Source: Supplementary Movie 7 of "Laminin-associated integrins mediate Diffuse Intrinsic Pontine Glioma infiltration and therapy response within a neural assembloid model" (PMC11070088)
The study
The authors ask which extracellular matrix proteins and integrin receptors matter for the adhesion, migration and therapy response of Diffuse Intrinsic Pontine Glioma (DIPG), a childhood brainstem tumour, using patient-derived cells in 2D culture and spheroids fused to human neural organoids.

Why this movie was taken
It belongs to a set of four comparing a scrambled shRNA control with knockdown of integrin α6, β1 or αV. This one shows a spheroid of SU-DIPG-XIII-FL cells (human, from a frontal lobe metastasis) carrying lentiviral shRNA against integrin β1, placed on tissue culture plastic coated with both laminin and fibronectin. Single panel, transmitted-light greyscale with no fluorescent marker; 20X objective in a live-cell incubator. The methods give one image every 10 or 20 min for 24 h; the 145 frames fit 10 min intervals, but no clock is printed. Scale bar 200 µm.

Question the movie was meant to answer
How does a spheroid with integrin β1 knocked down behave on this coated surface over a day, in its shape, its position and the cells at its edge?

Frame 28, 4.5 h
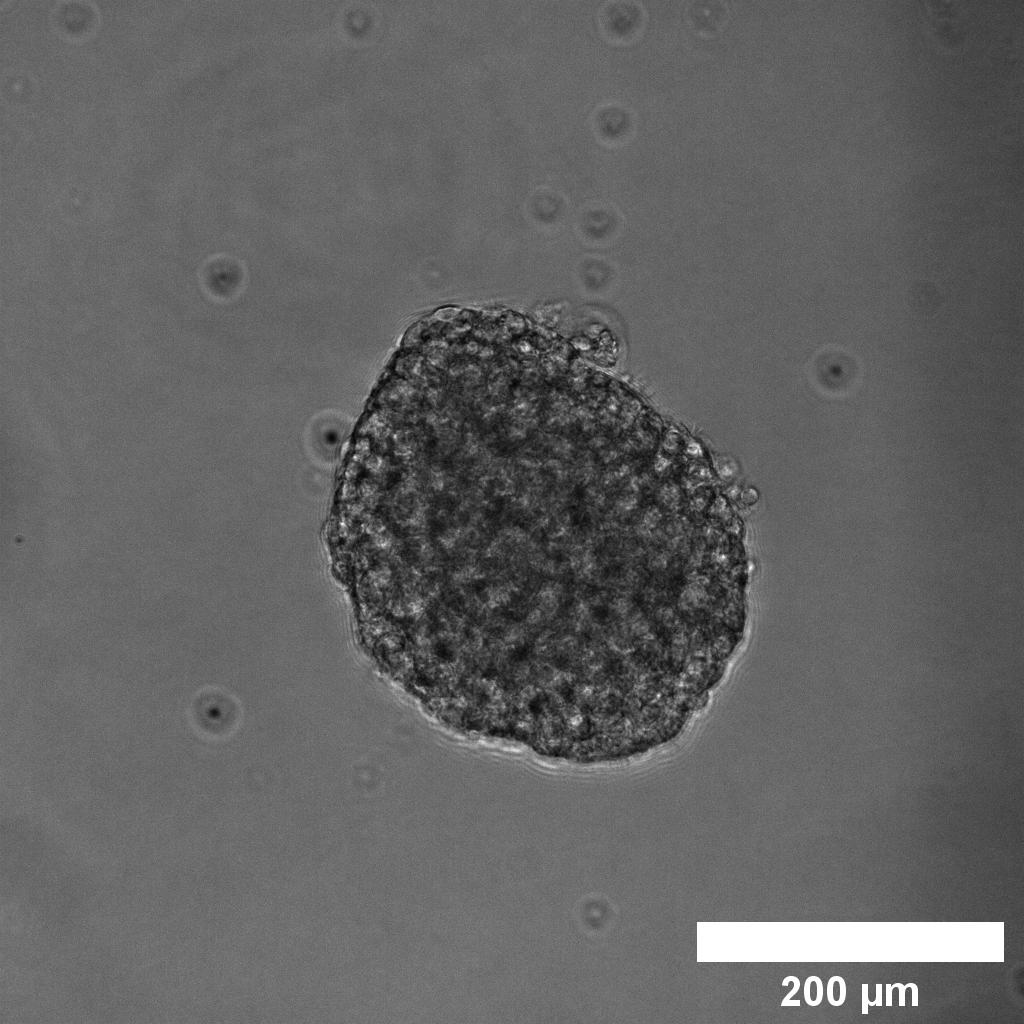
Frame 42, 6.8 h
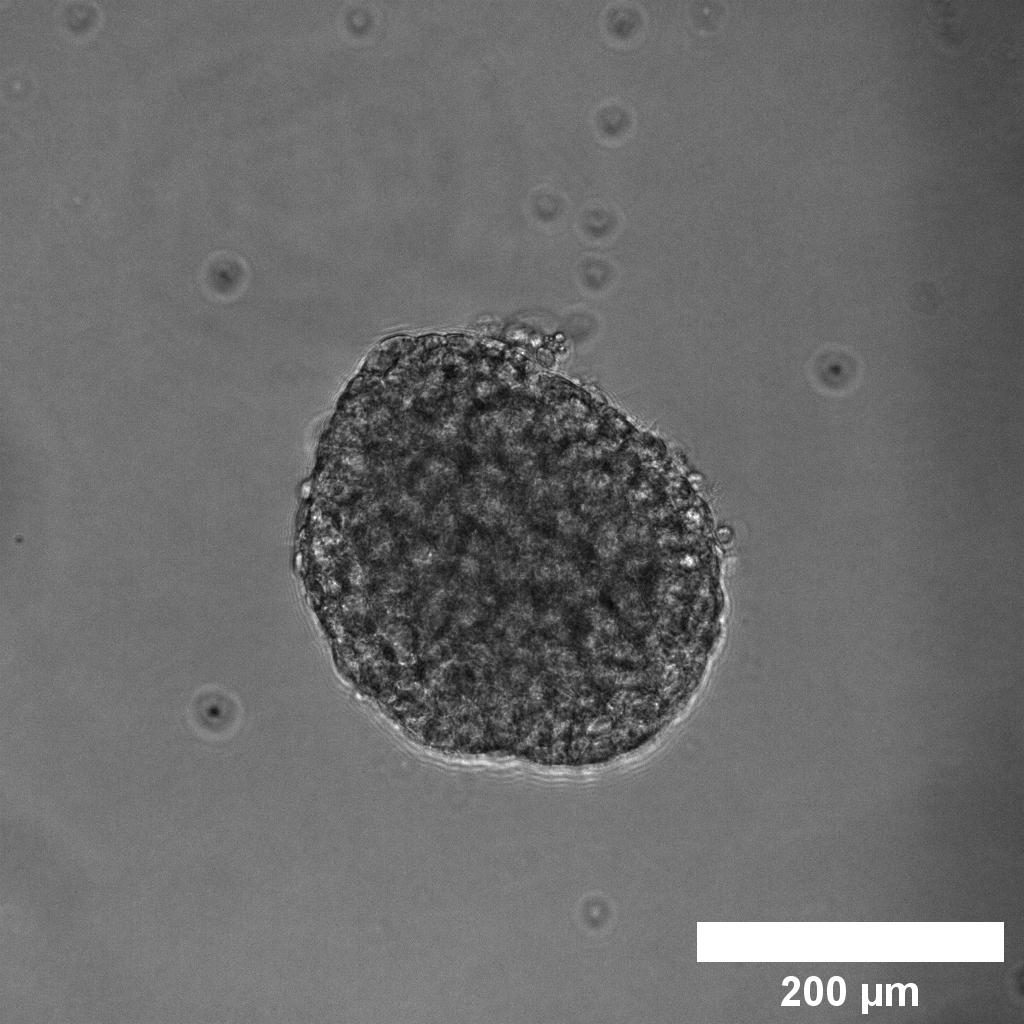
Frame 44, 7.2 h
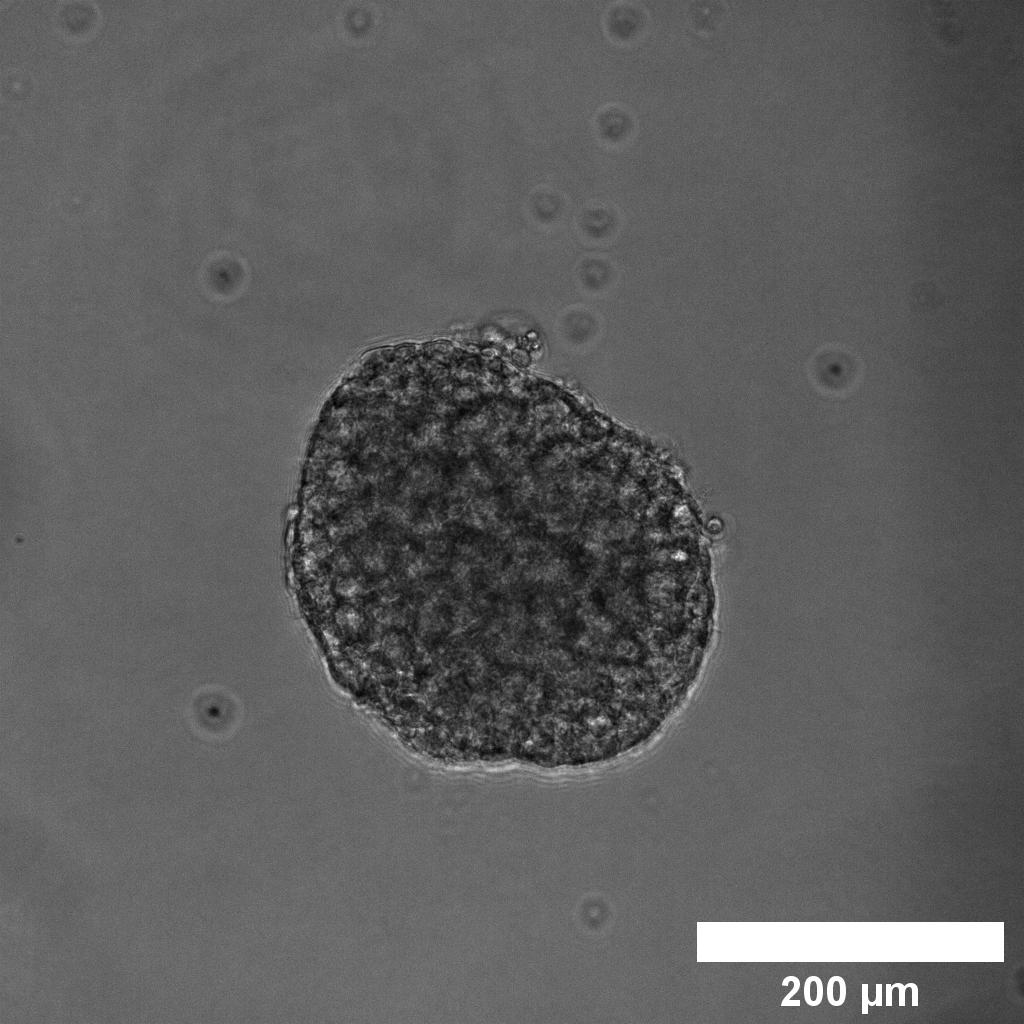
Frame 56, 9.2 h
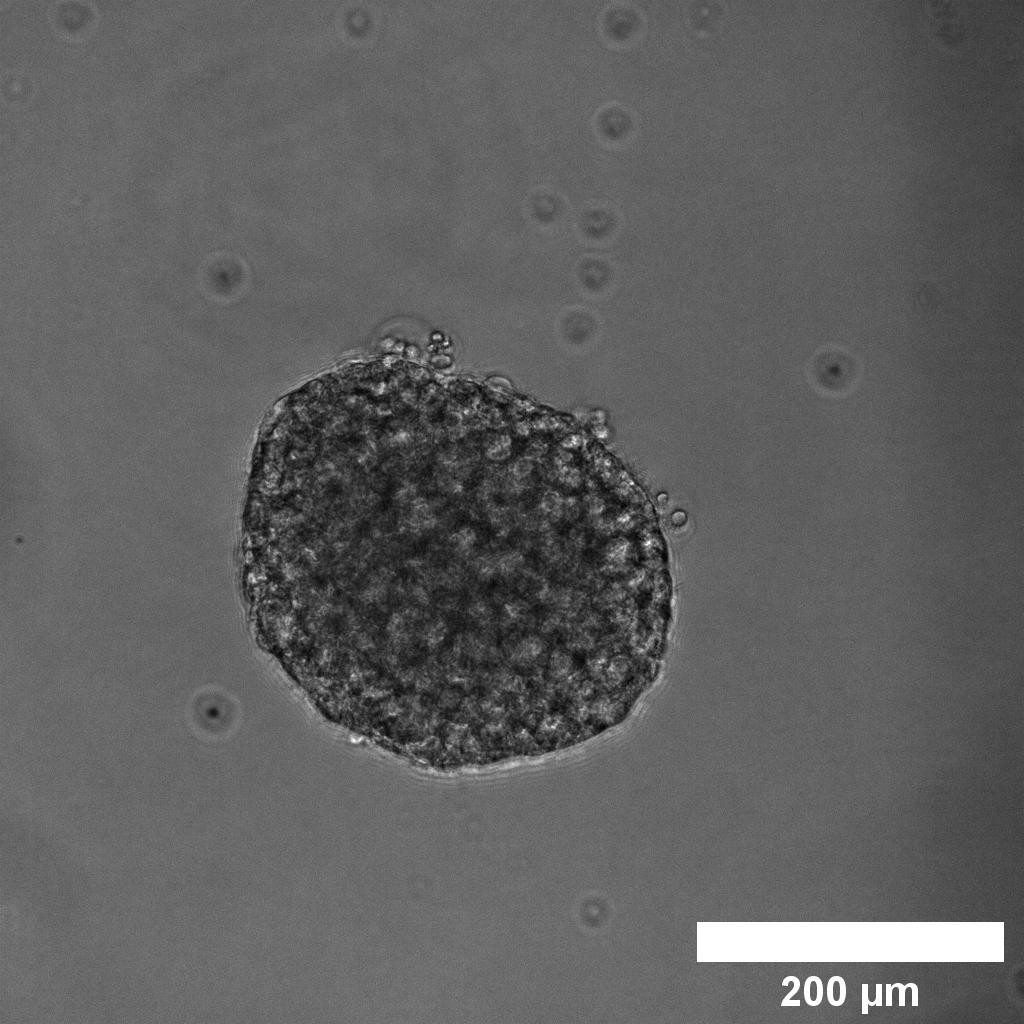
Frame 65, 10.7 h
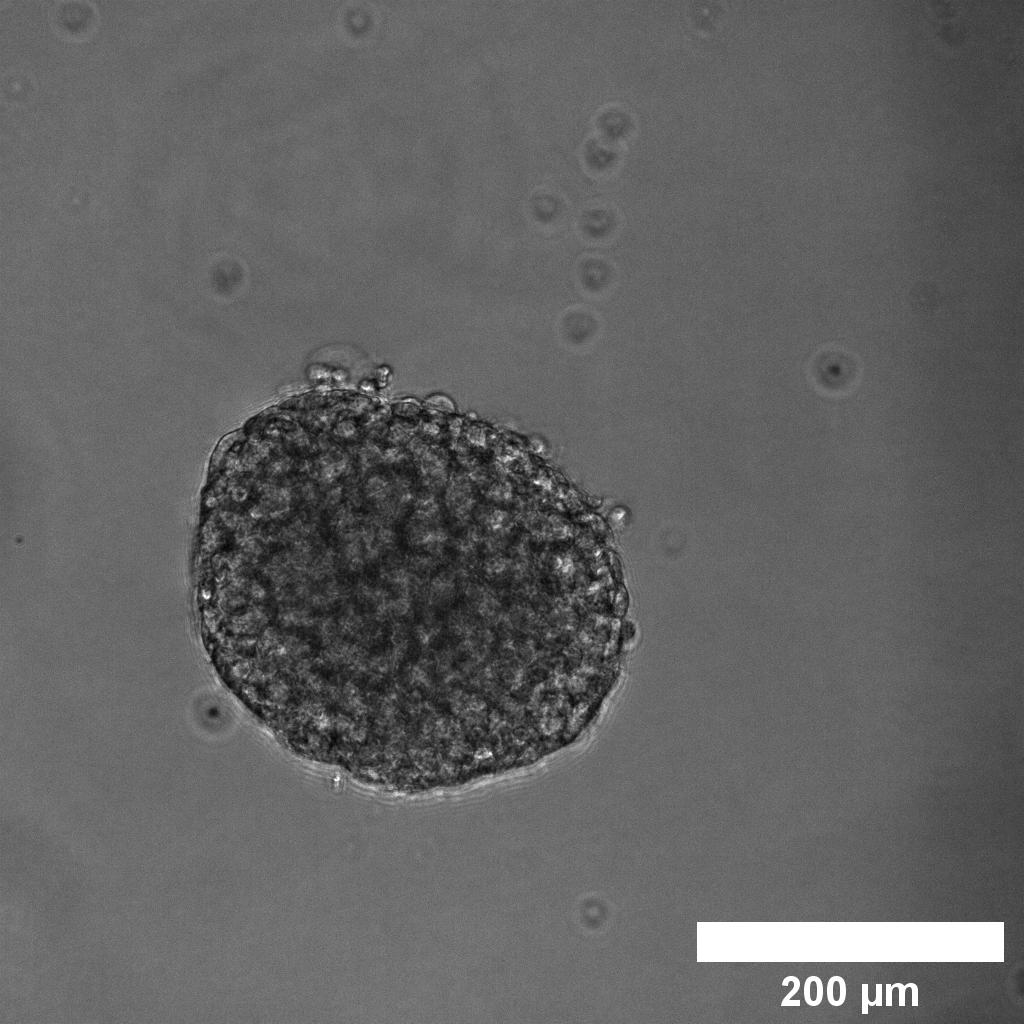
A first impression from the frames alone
The spheroid may stall, recoil or change its turning when its rim meets a fixed body, then ride over it. Seen: the leading rim reaches a first fixed body at about 4.5-5.3 h and covers it by 6.8 h, and the turning reverses at about 5.3 h. It reaches a second fixed body at about 10.0-10.2 h. The fast drift then stalls, the mass later retreats from that body, returns near 20 h, rocks without net travel to 20.7 h and slides over it by 21.3-21.5 h. The notes record the stalls and the covering separately but do not link them. Inference: small objects under the overhang could act as mechanical obstacles or temporary sticking points for a weakly held mass. Two encounters could be coincidence, and the obstacle may lie below the visible rim contact.

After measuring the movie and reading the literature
No proof that debris steers the drifting spheroid
The drifting tumour-cell ball passes over two small bodies on the dish, but it also stops and turns when neither is at its edge, and too few contacts were filmed to show that the bodies stop or turn it.

The claim needs a controlled test, such as beads placed in the path or sections of the underside. Neither can be made from this movie, so cause is untested. What can be asked is whether stalls and turns gather at contact; they do not do so measurably.

The integrin beta1 knockdown spheroid does not spread like the scrambled control. It drifts left, reaches about 40 um/h near 9.3 h, slows sharply at 10 h, retreats in part and sets off again. It turns about 14 degrees clockwise, then about 30 anticlockwise. Its rim covers two bodies, near 5-7 h and 21-21.7 h.

The first body is not a fixed object met at 4.5 h: it lies at the rim from the start and shifts about 16 um before settling. Evidence for the idea is that the turn reverses and speed dips to 6.4 um/h during its covering. Against, mean speed then is ordinary (10.1 against 11.5 um/h, p = 0.49), clockwise turning was already fading, and the tissue above the body runs ahead of the centre, opposite to a sticking point.

The second body is immobile. The fast drift collapses with the dark rim still about 24 um from its centre. The rim then creeps to 12 um, speed reaches a minimum of about 2 um/h, and the mass retreats; that coincidence is the best support for a bumper. Yet the later covering of the same body runs at 17-26 um/h.

Overall, 7 of 10 speed minima lie away from the rim contacts with these two bodies, although two of those seven come after an untracked third body appeared. Pooled contact frames are neither slower (11.5 versus 11.2 um/h, p = 0.53) nor more turning (p = 0.74). One looser subset is slower (p = 0.06), mostly early hours. Only a fourfold slowdown would have been detected.

In alpha6 knockdown, one verified body was approached once and covered once. The covering ran at 21 um/h; the approach was slow at first and followed by retreat. Across both movies 2 of 3 coverings show no stall and one is equivocal. Stops and turns also occur in all four comparator movies measured.

The best account, by inference, is intermittent drift of a weakly attached ball over debris under its overhang. The authors report whole-spheroid walking on fibronectin. The image of Fig. S8, their figure of this experiment, could not be displayed. The nearest outside paper opened describes aggregates rolling up microgels.

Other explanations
1) Body 2 was a temporary bumper at 11.3-11.5 h (about 0.12). For: closest approach, speed minimum and reversal coincide; a similar approach and retreat in alpha6 KD. Against: drift had already collapsed at a 24 um gap; body did not move; later covering of the same body was fast. 
2) Body 1 altered the turning (about 0.05). For: reversal at 5.2-5.4 h and speed minimum at 5.8 h fall within covering. Against: it abuts the rim from 0 h, clockwise turning flattens from about 3.5-4.2 h, and overlying material runs ahead, the wrong sense for pinning. 
3) Stage jump (under 0.02): bodies 2 and 4 stay put. 
4) Hidden basal attachments or coating patches cause stalls independently of the visible bodies (untested, compatible with the main account; one focal plane).

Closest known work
PMC11070088 (opened): same line and assay; whole-spheroid walking on fibronectin; no tracking or debris encounters. PMC13248798 (opened in passages): adhesion and contractility translate and rotate aggregates as they take up microgels ('snowballing'); differs in cell type, in free adhesive particles and in uptake rather than passage over them. PMC7001941 (not opened; abstract opening): glioma aggregates on substrates of tuned adhesion. Searches found no spheroid stalled at an obstacle. What is left as new is only an unproven coincidence at one close approach.

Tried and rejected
Mask-only rim distance includes halo and body 1's ring, so a dark-rim gap was measured for body 2. A check returned nothing and was replaced by checks. The automatic alpha6 body list was contaminated by a bad mask and false peaks; its pooled result is not used, and one body was verified and retested. Tracking of the third body failed; it is absent at frame 102 and present at the rim at frame 103. My first draft called the alpha6 body ridden over repeatedly and the later stalls free of any body; both were too strong and are corrected.

